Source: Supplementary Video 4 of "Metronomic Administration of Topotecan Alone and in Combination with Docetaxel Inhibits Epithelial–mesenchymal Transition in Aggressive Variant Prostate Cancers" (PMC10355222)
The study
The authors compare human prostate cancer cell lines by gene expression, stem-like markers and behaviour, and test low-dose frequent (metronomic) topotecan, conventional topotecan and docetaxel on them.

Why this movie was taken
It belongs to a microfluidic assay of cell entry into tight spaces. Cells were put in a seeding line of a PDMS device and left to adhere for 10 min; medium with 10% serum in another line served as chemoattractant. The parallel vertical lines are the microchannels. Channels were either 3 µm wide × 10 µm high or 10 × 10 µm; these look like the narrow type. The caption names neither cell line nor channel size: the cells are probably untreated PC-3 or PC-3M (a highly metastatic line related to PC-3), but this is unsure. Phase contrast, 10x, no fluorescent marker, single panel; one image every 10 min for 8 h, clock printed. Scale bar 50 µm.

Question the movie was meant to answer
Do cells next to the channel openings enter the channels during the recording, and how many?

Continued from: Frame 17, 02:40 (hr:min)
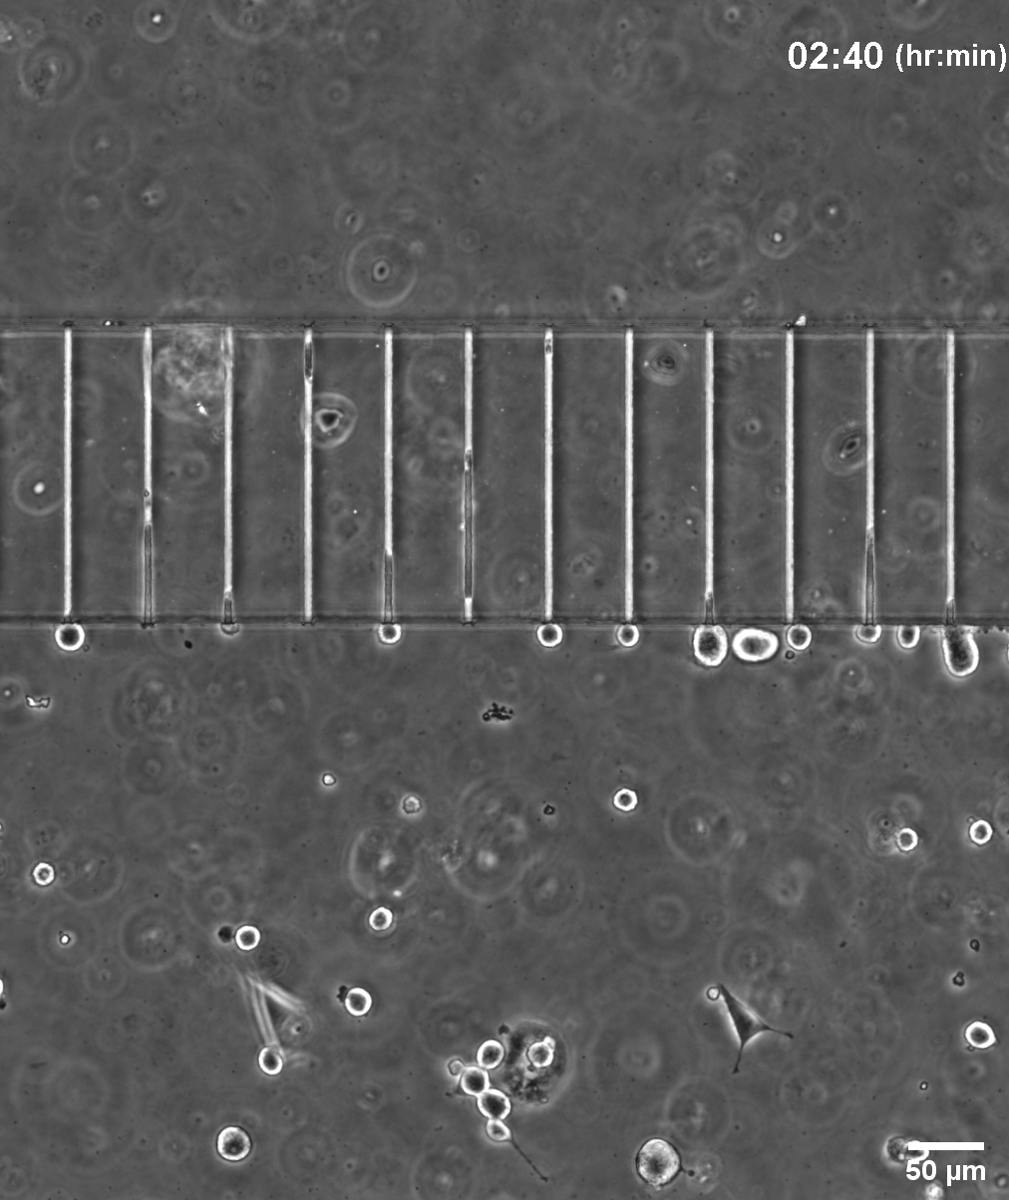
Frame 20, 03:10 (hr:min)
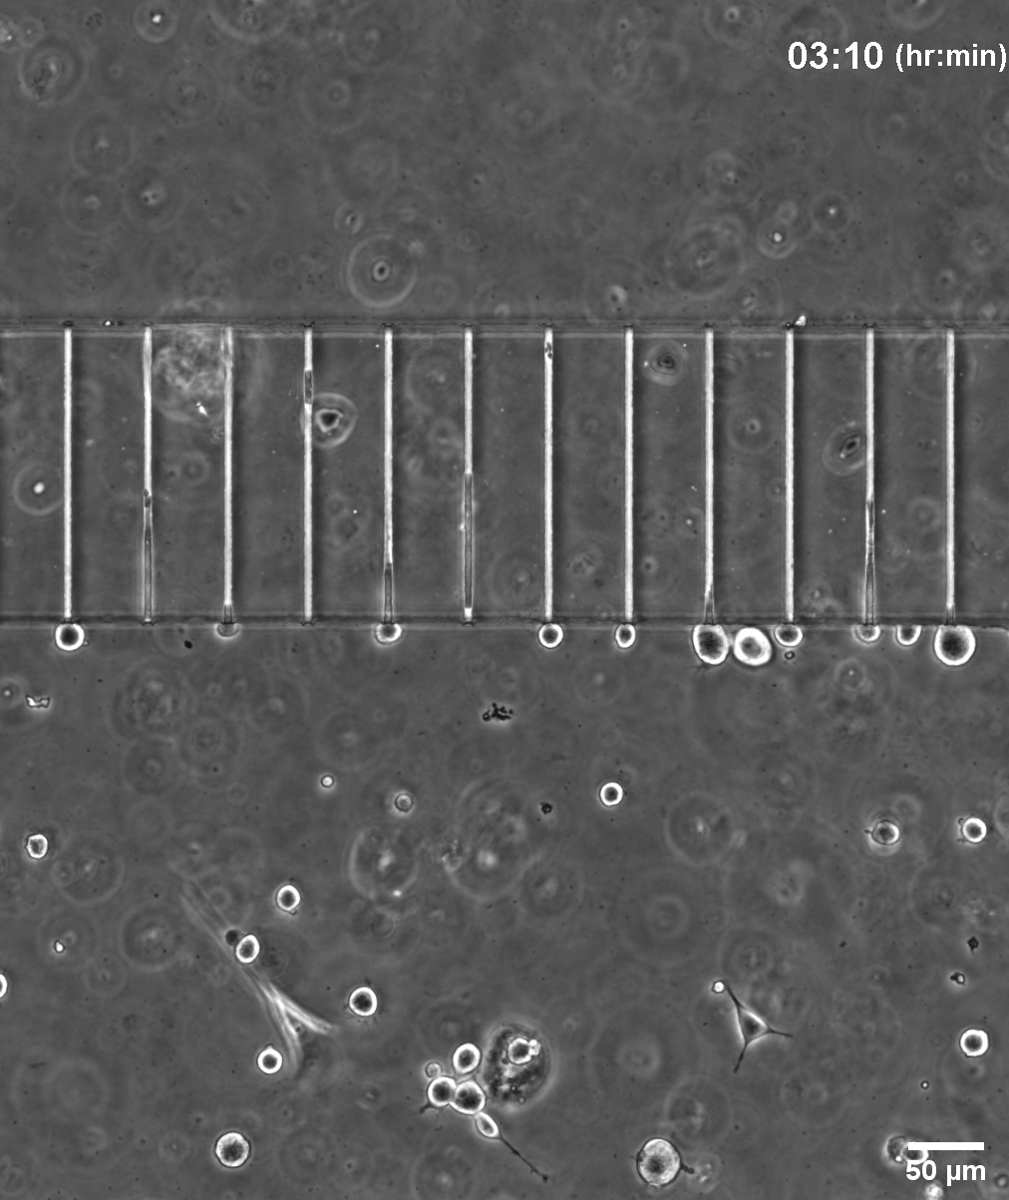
The confined cells now show that entry does not guarantee onward migration. The sixth cell stays fully inside, but its front pulls back roughly 15 µm and its rear shifts several micrometres toward the mouth, so it backs up while keeping most of its length. Polarity reversal or loss of wall grip could explain this. In channel four, the small body that slipped in from the serum side also moves nearly 20 µm toward the seeding side, so backflow may contribute. However, a small particle in channel seven does not move that way, and the eleventh cell extends about 20 µm farther with its cap still outside, so any flow does not dominate every channel.

No new whole-body entry occurs; the second cell remains inside. The fifth and third fronts shorten slightly. At mouth ten, the small neighbour has reached the opening that the large cell left and flattens over it, so a vacated mouth can be taken over. The twelfth rounds up, weakening my reading of its elongation as commitment to entry.

In the seeding line, one round cell flattens with fine projections, probably restarting adhesion. Another moves about 60 µm while still round, more consistent with drift than crawling.

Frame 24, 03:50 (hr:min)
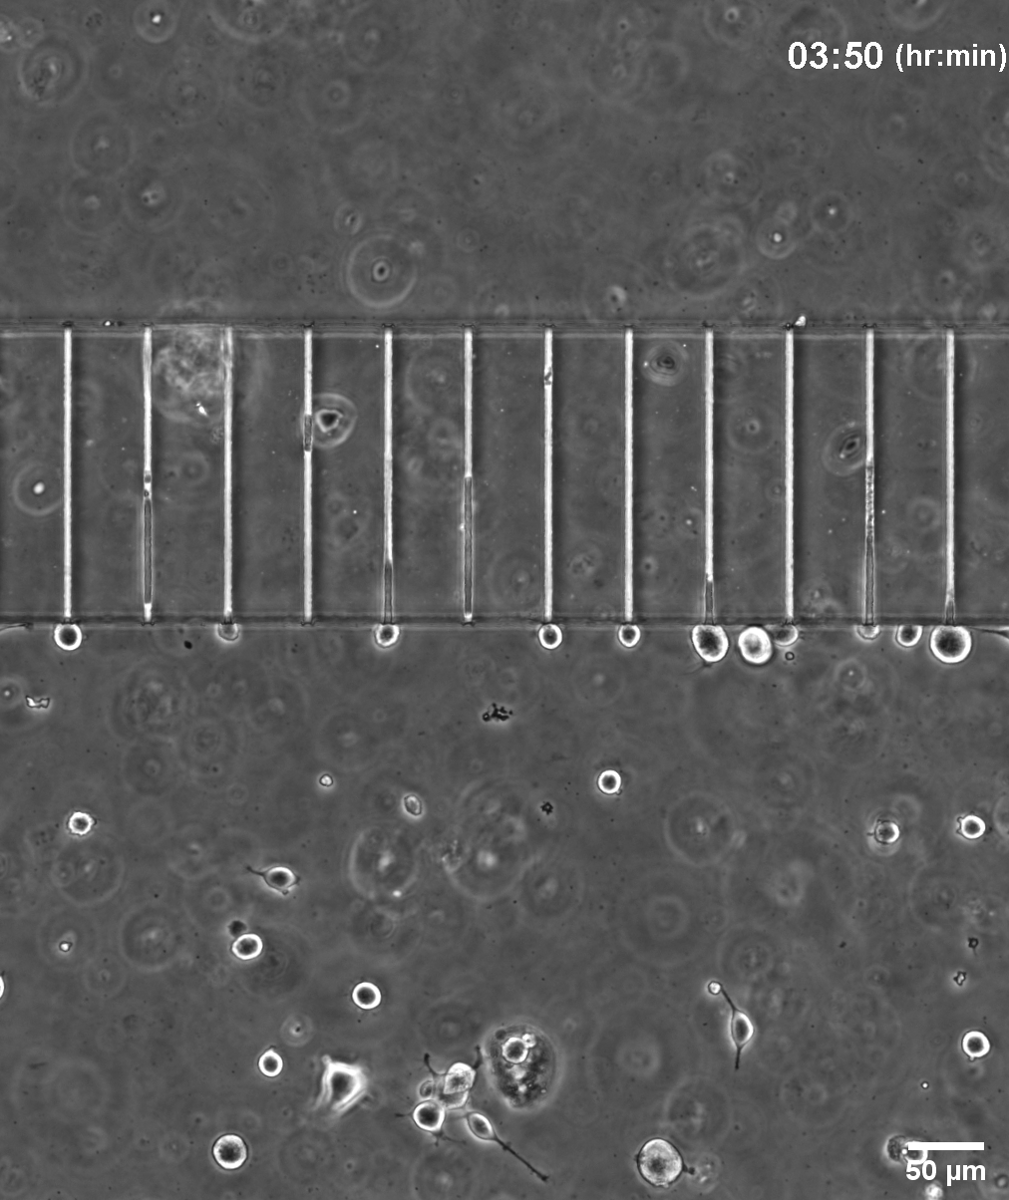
The second cell now migrates as a fully confined cell: its rear clears the mouth by roughly 10 µm while its body front reaches about 85 µm, so it has not merely lodged inside. A small separate patch near 95 µm may be a thin tip or a shed fragment pushed ahead. The fifth cell makes the longest probe so far: a very thin process runs from about 60 to 110 µm into the channel by 03:50, although its thick front stays near 40 µm and its round body stays outside. It can therefore reach past the middle of the channel without moving its bulk, which fits body transfer, not protrusion, as the difficult step. The eleventh cell's granular leading segment gains about 25 µm, yet a small cap persists outside. The ninth and twelfth lengthen short processes without loading their bodies. The sixth barely moves, with its rear now almost at the mouth.

The bodies in channels four and seven move about 30 and 20 µm toward the seeding side, strengthening the case for backflow. Whole-body entries from the seeding side remain at two.

In the seeding line, a very elongated, out-of-focus cell, probably on another surface, collapses within 10 minutes into a compact triangle, consistent with its stretched tail losing adhesion and recoiling. One round cell grows opposed processes, a tripolar cell becomes a spindle, and clustered cells spread, so adhesion is recovering in some cells rather than failing throughout.

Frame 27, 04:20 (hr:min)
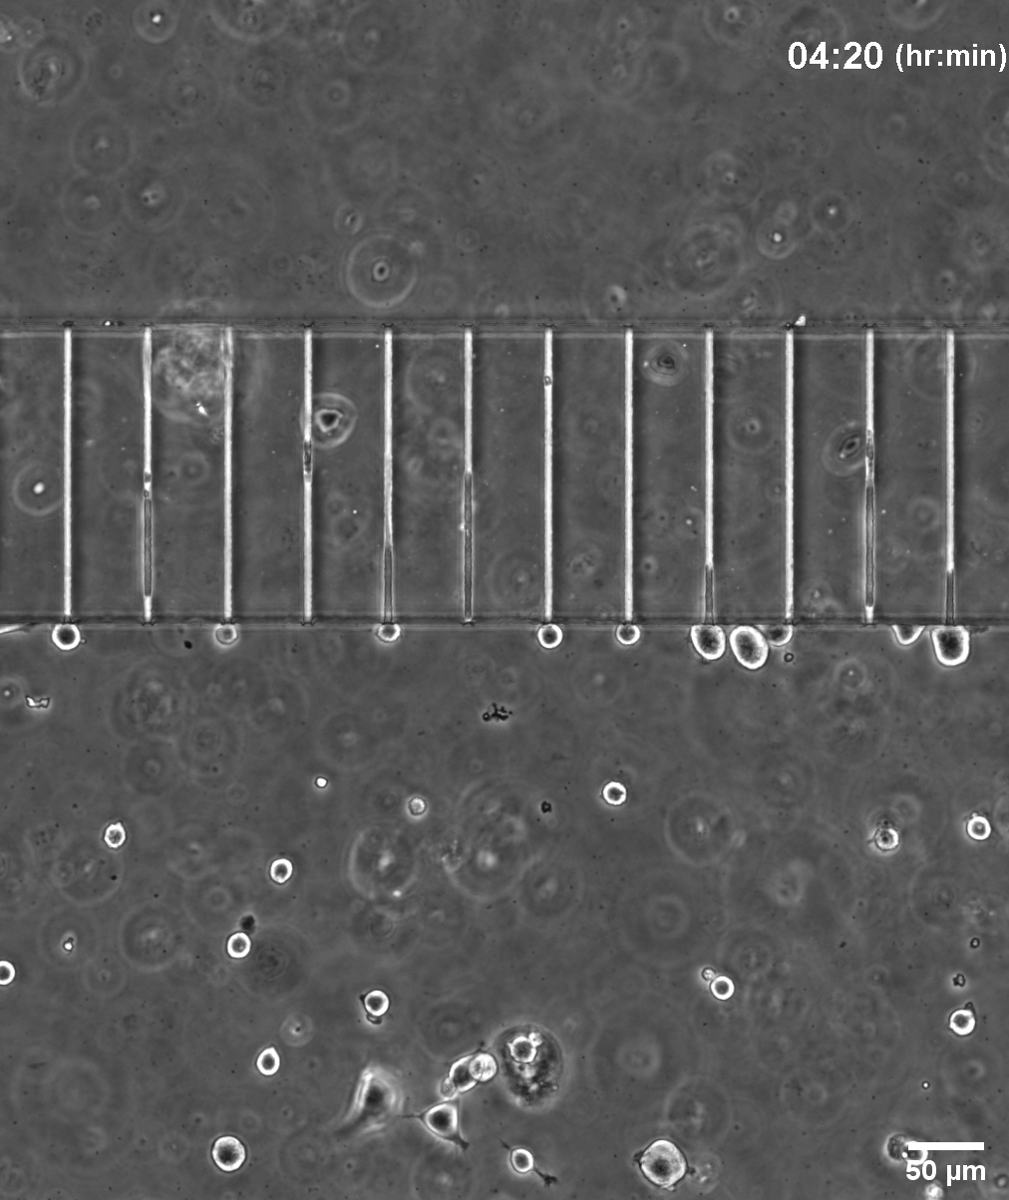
The eleventh cell completes the third whole-body entry from the seeding side: its outer cap disappears by about 04:10–04:20 and its rear then clears the mouth by roughly 10 µm, while its front gains about 20 µm. Front advance and rear transfer continue together, so the long-persistent cap delayed entry but did not block it, consistent with slow passage of a bulky region, possibly the nucleus. The third cell does the opposite: it withdraws the last of its process and sits round outside its mouth from 04:00, so even a largely loaded body can back out. The fifth cell's cap shrinks as its thick front advances about 10 µm behind the thin process, suggesting renewed loading. The ninth extends about 10 µm and the twelfth 15–20 µm, and the twelfth's body flattens against its mouth. Inside, the second cell's rear edges forward behind a stationary front; the sixth barely moves.

The body in channel four moves almost another 20 µm toward the seeding side, but that in channel seven nearly stops, weakening shared backflow as the explanation.

In the seeding line, several elongated cells shorten and round, two drawing their bodies toward attached processes, so the adhesion recovery I described was partly transient. A clustered cell becomes angular and the compact triangle broadens, so others still hold the substrate.

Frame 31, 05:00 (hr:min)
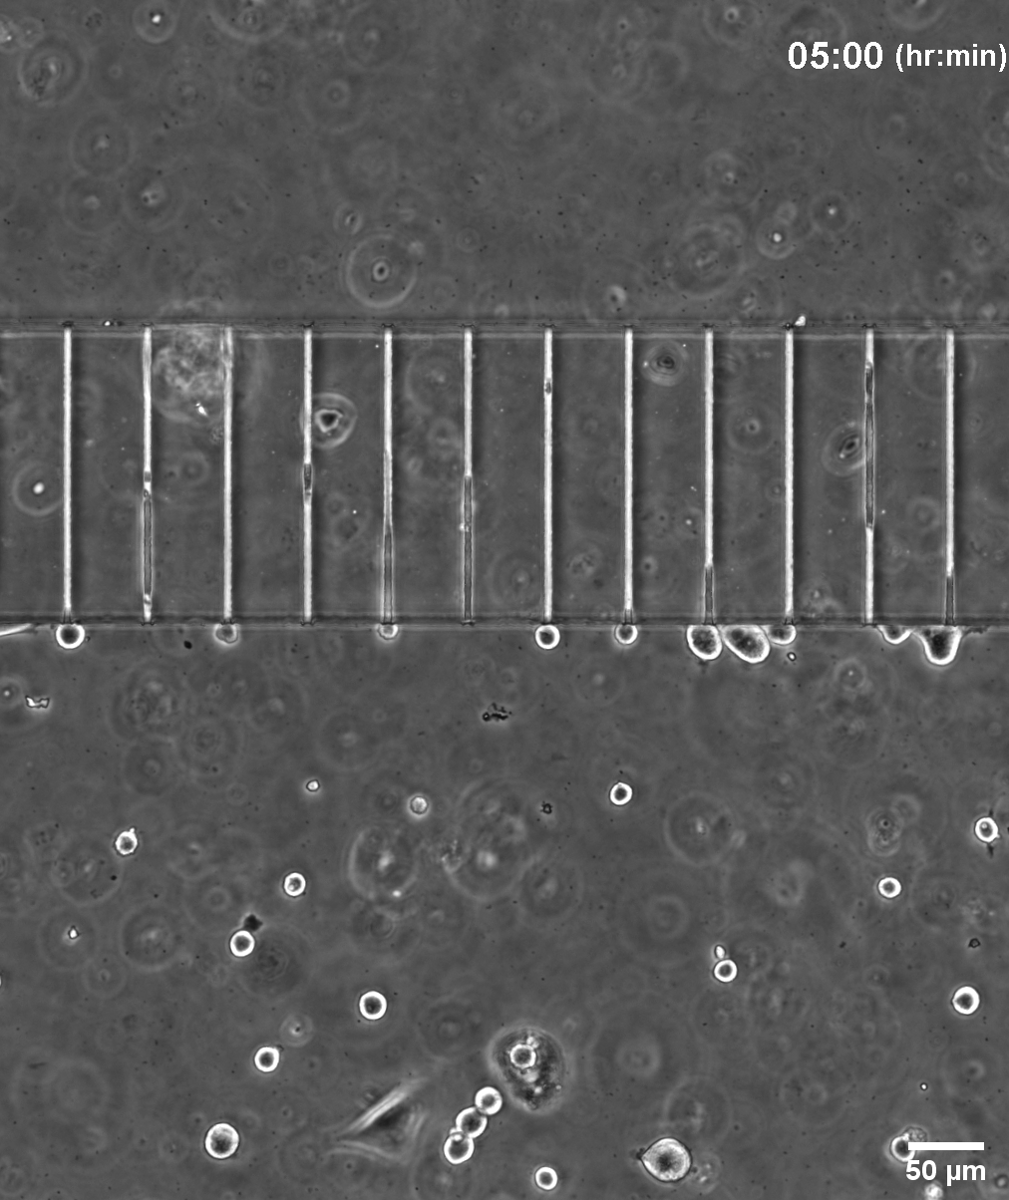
The eleventh cell, now free of the mouth, migrates fast as a fully confined cell: its front advances about 40 µm and its rear about 50 µm, bringing it within roughly 20–25 µm of the serum side. Its rear moves fastest in the first 10 minutes while its front hardly advances, so it shortens before re-extending. Release of the trailing end, followed by renewed front extension, would explain this order. The sixth cell stays nearly still with its rear back at the mouth, and the second makes no forward progress, so entry and onward motility are separable. The body in channel four creeps another 15 µm toward the seeding side, so a shared flow cannot be carrying everything.

The fifth cell loads more of itself: its thick front advances from about 50 to 65 µm as its cap shrinks, filling along the thin process already ahead of it. Whole-body entries from the seeding side remain at three. The twelfth's process peaks near 40 µm at 04:30–04:40, then shortens by about 10 µm as its body flattens along the wall, probably spending adhesion there rather than entering. The first cell, withdrawn since 01:00, restarts a short process of about 10 µm.

In the seeding line, the clustered angular cell and a tailed cell round up within 10 minutes, so their hold was brief. The broad triangular cell instead spreads thinly, then narrows into a tapered shape.

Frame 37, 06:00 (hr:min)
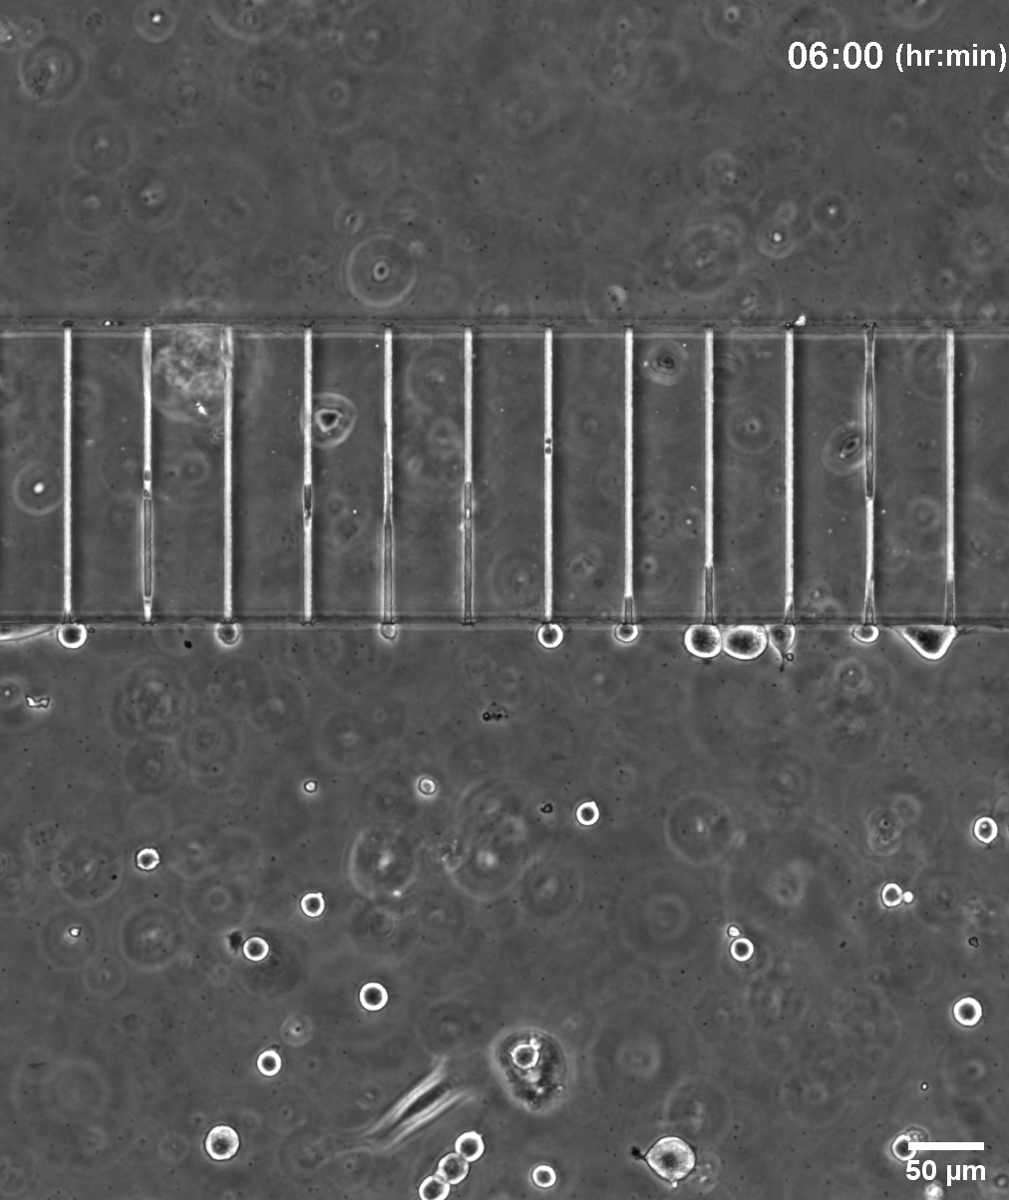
The eleventh cell has nearly crossed its channel: its tapered front reaches the serum-side exit as its rear follows by about 20 µm, much slower than after its release from the mouth. Its body remains inside. Behind it, the small cell beside the twelfth shifts about 20 µm sideways into the vacated mouth by 05:20 and extends a process of roughly 25 µm, so, as at mouth ten, a freed opening recruits a neighbour, perhaps through wall adhesion or serum cues.

The eighth cell, and more faintly the small cell now at mouth ten, also begin probing, which widens the spread of onset times. That cell at mouth ten loses its refractility and extends a tail away from its channel. The fifth cell's thin process lengthens from about 115 to 130 µm while its thick front barely gains. The ninth stalls and the twelfth spreads along the wall; the second and sixth barely move. Whole-body entries from the seeding side remain at three.

The particle in channel seven moves back about 25–30 µm near 05:50, and the body in channel four, after an hour of slow creep, moves about 15 µm the same way between 05:30 and 05:50. This near-coincidence fits a brief shared push of fluid better than steady flow, although the confined cells do not shift with it. In the seeding line, the triangular cell narrows into a spindle, while the round cells drift in different directions.

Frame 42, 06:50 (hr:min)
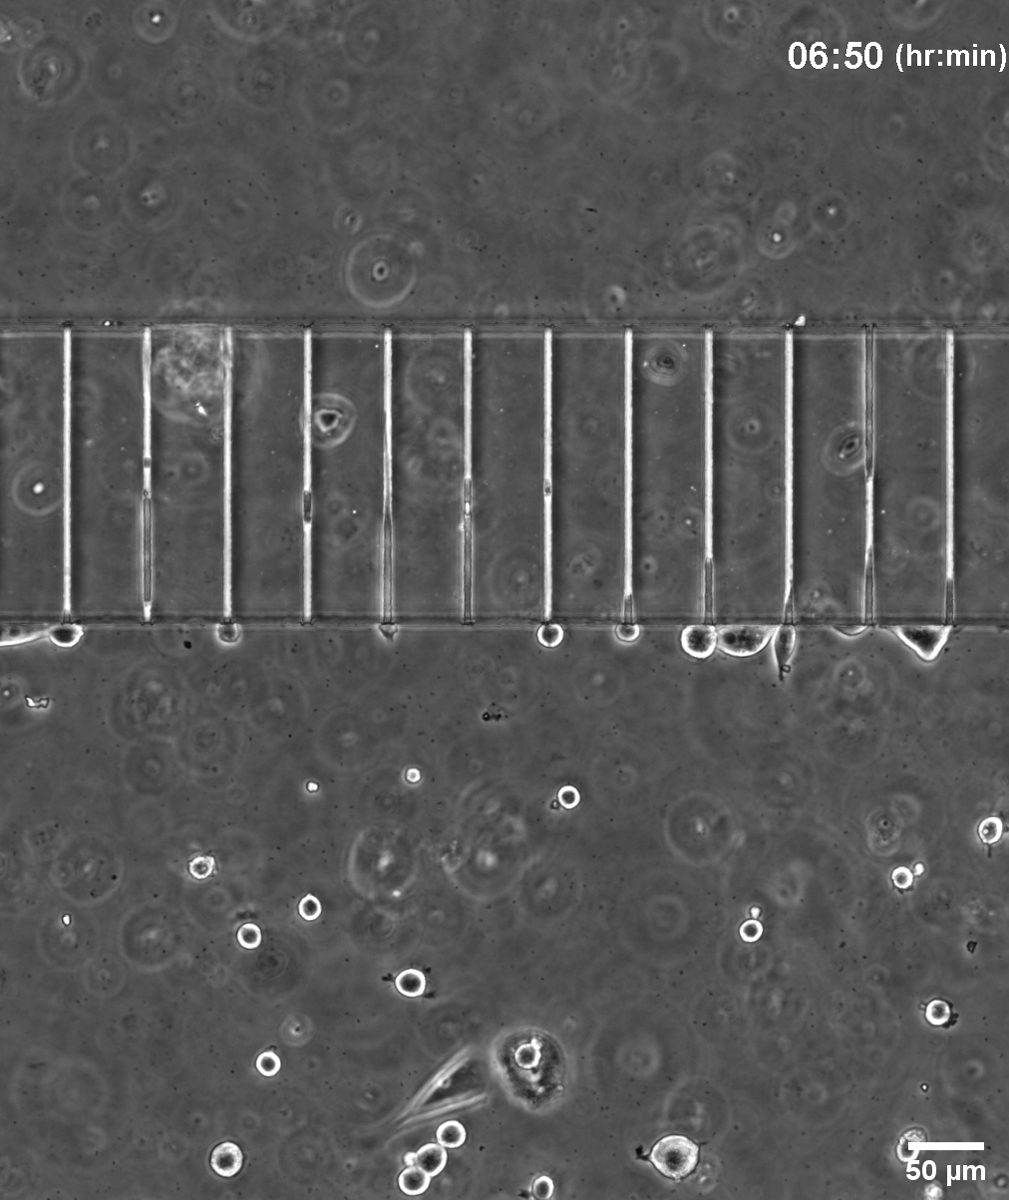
The system is now loading two more cells into channels. The second cell at mouth eleven extends its process from about 25 to 45 µm while its round body flattens, from about 06:20, into a thin cap beside the opening. Loss outside matched by gain inside supports active entry, though part of the body spreads along the wall. The fifth cell's cap shrinks to a small, pointed remnant, the closest it has come to entry, and its thin process reaches about 140 µm, far ahead of a thick front at roughly 70 µm. Neither has finished, so whole-body entries from the seeding side remain at three.

Ahead in channel eleven, the leading cell's rear advances roughly 15 µm while its front stays at the exit; it shortens without emerging, perhaps because its front lacks grip there. The small cell at mouth ten becomes a spindle, lengthening its channel process to about 25 µm while keeping its outward tail, so it pulls in both directions. The second and sixth stay stalled.

The particle in channel seven jumps about 25 µm toward the seeding side by 06:10 and a further 10 µm soon after, then shifts back and forth by several micrometres, while the body in channel four stops. Back-and-forth movement of so small an object suggests passive debris rather than a crawling cell. In the seeding line, the spindle rebroadens while round cells keep drifting.

